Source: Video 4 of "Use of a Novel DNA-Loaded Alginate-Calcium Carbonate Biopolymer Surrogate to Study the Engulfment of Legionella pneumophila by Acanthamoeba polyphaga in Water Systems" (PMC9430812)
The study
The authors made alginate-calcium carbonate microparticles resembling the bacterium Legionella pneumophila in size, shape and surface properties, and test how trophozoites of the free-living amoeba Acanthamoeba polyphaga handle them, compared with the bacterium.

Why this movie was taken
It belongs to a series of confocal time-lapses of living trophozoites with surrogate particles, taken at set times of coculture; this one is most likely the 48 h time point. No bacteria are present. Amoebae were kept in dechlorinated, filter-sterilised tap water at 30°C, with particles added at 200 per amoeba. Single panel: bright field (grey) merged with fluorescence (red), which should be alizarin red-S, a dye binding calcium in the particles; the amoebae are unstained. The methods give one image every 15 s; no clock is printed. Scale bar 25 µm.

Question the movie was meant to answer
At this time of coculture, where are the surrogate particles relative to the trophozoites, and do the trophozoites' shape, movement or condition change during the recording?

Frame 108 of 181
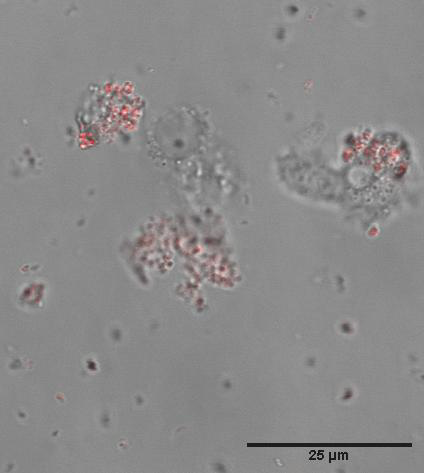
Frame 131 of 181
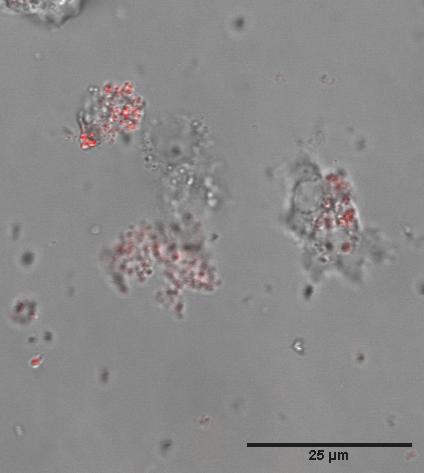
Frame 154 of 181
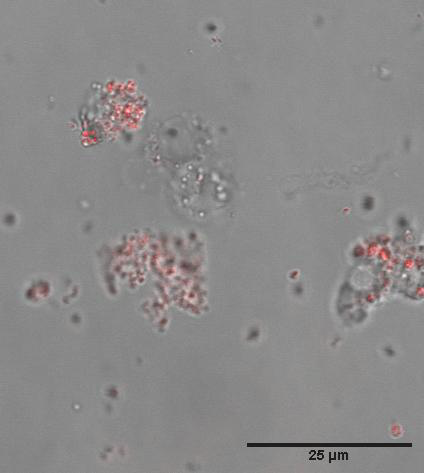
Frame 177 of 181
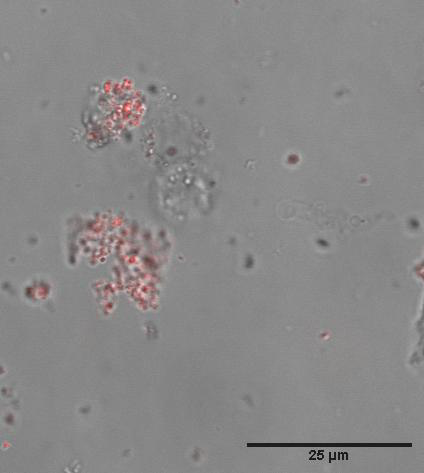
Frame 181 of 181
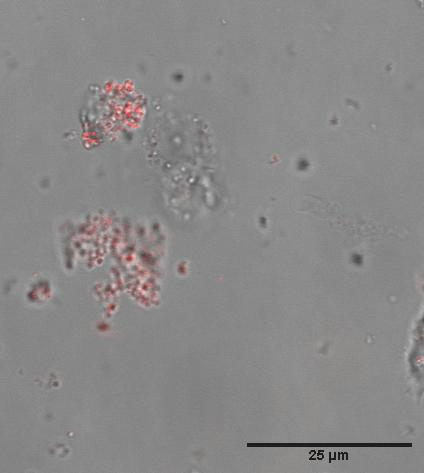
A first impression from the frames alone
A thin, beaded, unlabelled strip remains after the trophozoite withdraws and sways while anchored. Frames: a faint granular patch beside the withdrawing flank becomes a double-lined, wavy strip about 18 µm long. It persists for many minutes and in late frames appears to end in a small rounded loop or bulb. It carries no alizarin signal and is not pulled after the cell. Inference: it could be a retraction fibre or membrane sheet shed by the amoeba, perhaps with migrasome-like swellings, or else a pre-existing debris filament that the cell uncovered. If cell-derived, it would be a membrane trail that could capture particles or carry signals, and the study does not describe one.

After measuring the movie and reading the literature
A crawling amoeba uncovers a membrane-like tube
Once, as a particle-laden amoeba moved off, it exposed a faint, particle-free, beaded tube about 18 micrometres long with a rounded end, which drifted and tilted nearby for the rest of the movie; whether the amoeba shed it or dragged it there from a dead neighbour cannot be told.

First, what could not be tested: the amoebae carry no membrane dye, so neither the nature nor the origin of this object can be settled, and it was seen once (1 strip, 1 cell, 1 movie).

An Acanthamoeba trophozoite full of surrogate particles crawls across a pale lysed neighbour, turns and moves off. As its left flank recedes at frames 97-101, a faint beaded strip appears from beneath it. A pseudopod covers the strip again for about 25 frames and leaves it behind; from frame 133 to the end it lies in the open.

The object is real. Its length is 17.8 +/- 0.3 um in 19 frames (endpoints by eye), with a rounded bulb, a beaded middle and a tapering tail. It carries no alizarin signal in 8 of 8 frames, whereas aggregates measured on the same channel do. The spot was bare in frames 39-70, so it was not debris already lying there in the focal plane.

One point needs correction if it is meant of the strip: it is not anchored. It swings from +27 to -25 degrees, no point stays fixed, and it drifts 8 um at the bulb and 19 um at the tail, roughly toward the departing cell. The gap to the cell varies from 12.6 to 1.7 um, so there is no fixed-length tether, though a slack one is possible.

Two origins are about equally likely. The trophozoite may have shed a sheath of its own membrane (about 40%): timing, place, bulb and beads fit. Or it dragged a fragment of a lysed amoeba (about 40%): it lay against the pale cell until about frame 91. By eye that cell keeps its lobes and granules, but its measured area was about 9% lower afterwards, with overlapping ranges, which leans slightly against shedding. Trapped debris remains (about 18%).

It did not repeat. In s0004, many trophozoites crawl over about 11,600 um2 of later vacated ground, and neither viewing nor a residue detector found an elongated remnant; the same detector flagged the strip's site in the downsampled main movie. The other two movies cannot test it.

The paper cites this movie for lysis only; Figs 1-3 and S1-S4 show no strip. The nearest published case is Dictyostelium, which leaves retraction fibres and migrasomes that can float off glass; reviewed Acanthamoeba vesicles are far smaller. A single unlabelled event beside a lysed cell is of modest interest; a membrane dye loaded before coculture would decide.

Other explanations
(1) A piece of a lysed amoeba dragged under the trophozoite (about 40%, effectively tied). For: contact with the pale cell in frames about 62-91; a small spicule or particle in the gap as they part, 93-96; the paper reports lysis first at 48 h; strip and pale cell share low contrast and no dye; pale-cell area averaged about 243 um2 before contact (6 frames, 218-257) and 220 um2 after (6 frames, 187-233), about 9% less with overlapping ranges, while it also tilted and moved. Against: by eye its two lobes, dark granule and bright granules are all still there; no strand joins it to the strip. A template match meant to test this did not work after the cell had moved (0.18-0.44 against 0.62-0.91 before), so it gives no evidence either way.
(2) Drifting mucus, polymer ribbon or debris trapped under the cell (about 18%). For: free particles drift through and the strip drifts. Against: none seen arriving; bulb and beads look membranous; absence of calcium dye does not exclude polymer.
(3) Filament already lying at that site: excluded for the focal plane only.
(4) Compression, focus or contrast artefact: under 1%.
(5) Classical retraction fibre with migrasomes: about 5%, within the 40% above; too broad, not anchored, no swelling growth measured.

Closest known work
Nearest, opened: PMC12887596: Dictyostelium crawling on glass leaves retraction fibres and migrasomes; fibres can float off the glass and are hard to assign to a cell. Same: amoebozoan, random crawling, loose membranous remnants. Differs: identified by GFP-CpnE and WGA, other genus, thin fibres with vesicles rather than one broad 18 um beaded tube. Left as new, if cell-derived: size and form, in Acanthamoeba, in one event.
PMC6466093 (opened): Acanthamoeba castellanii extracellular vesicles, classes of 30-1000 nm; no trails in passages read.
PMC12298998 (opened): Acanthamoeba T5 live imaging of mechanical damage and pinch-off of target cells; bears on the dragged-fragment rival.
PMC10673465, PMC7168589 (abstract listings) and PMC9786993 (abstract): not opened.

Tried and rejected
Automatic segmentation: latched onto the amoeba and particles. Anchoring: rejected, smallest rms spread 4 um. Fixed-length tether to the cell: rejected, gap 1.7-12.6 um. Object already at the site: rejected in the focal plane. Loss of a piece from the pale cell: not excluded; area about 9% lower, overlapping ranges; template match uninformative. Second strip in the main movie: pale patch at 38-54 is an amoeba moving in it, not counted. Residue detector: positive control works but merges sway and cell halo, so it screens for elongated residue and does not measure it.

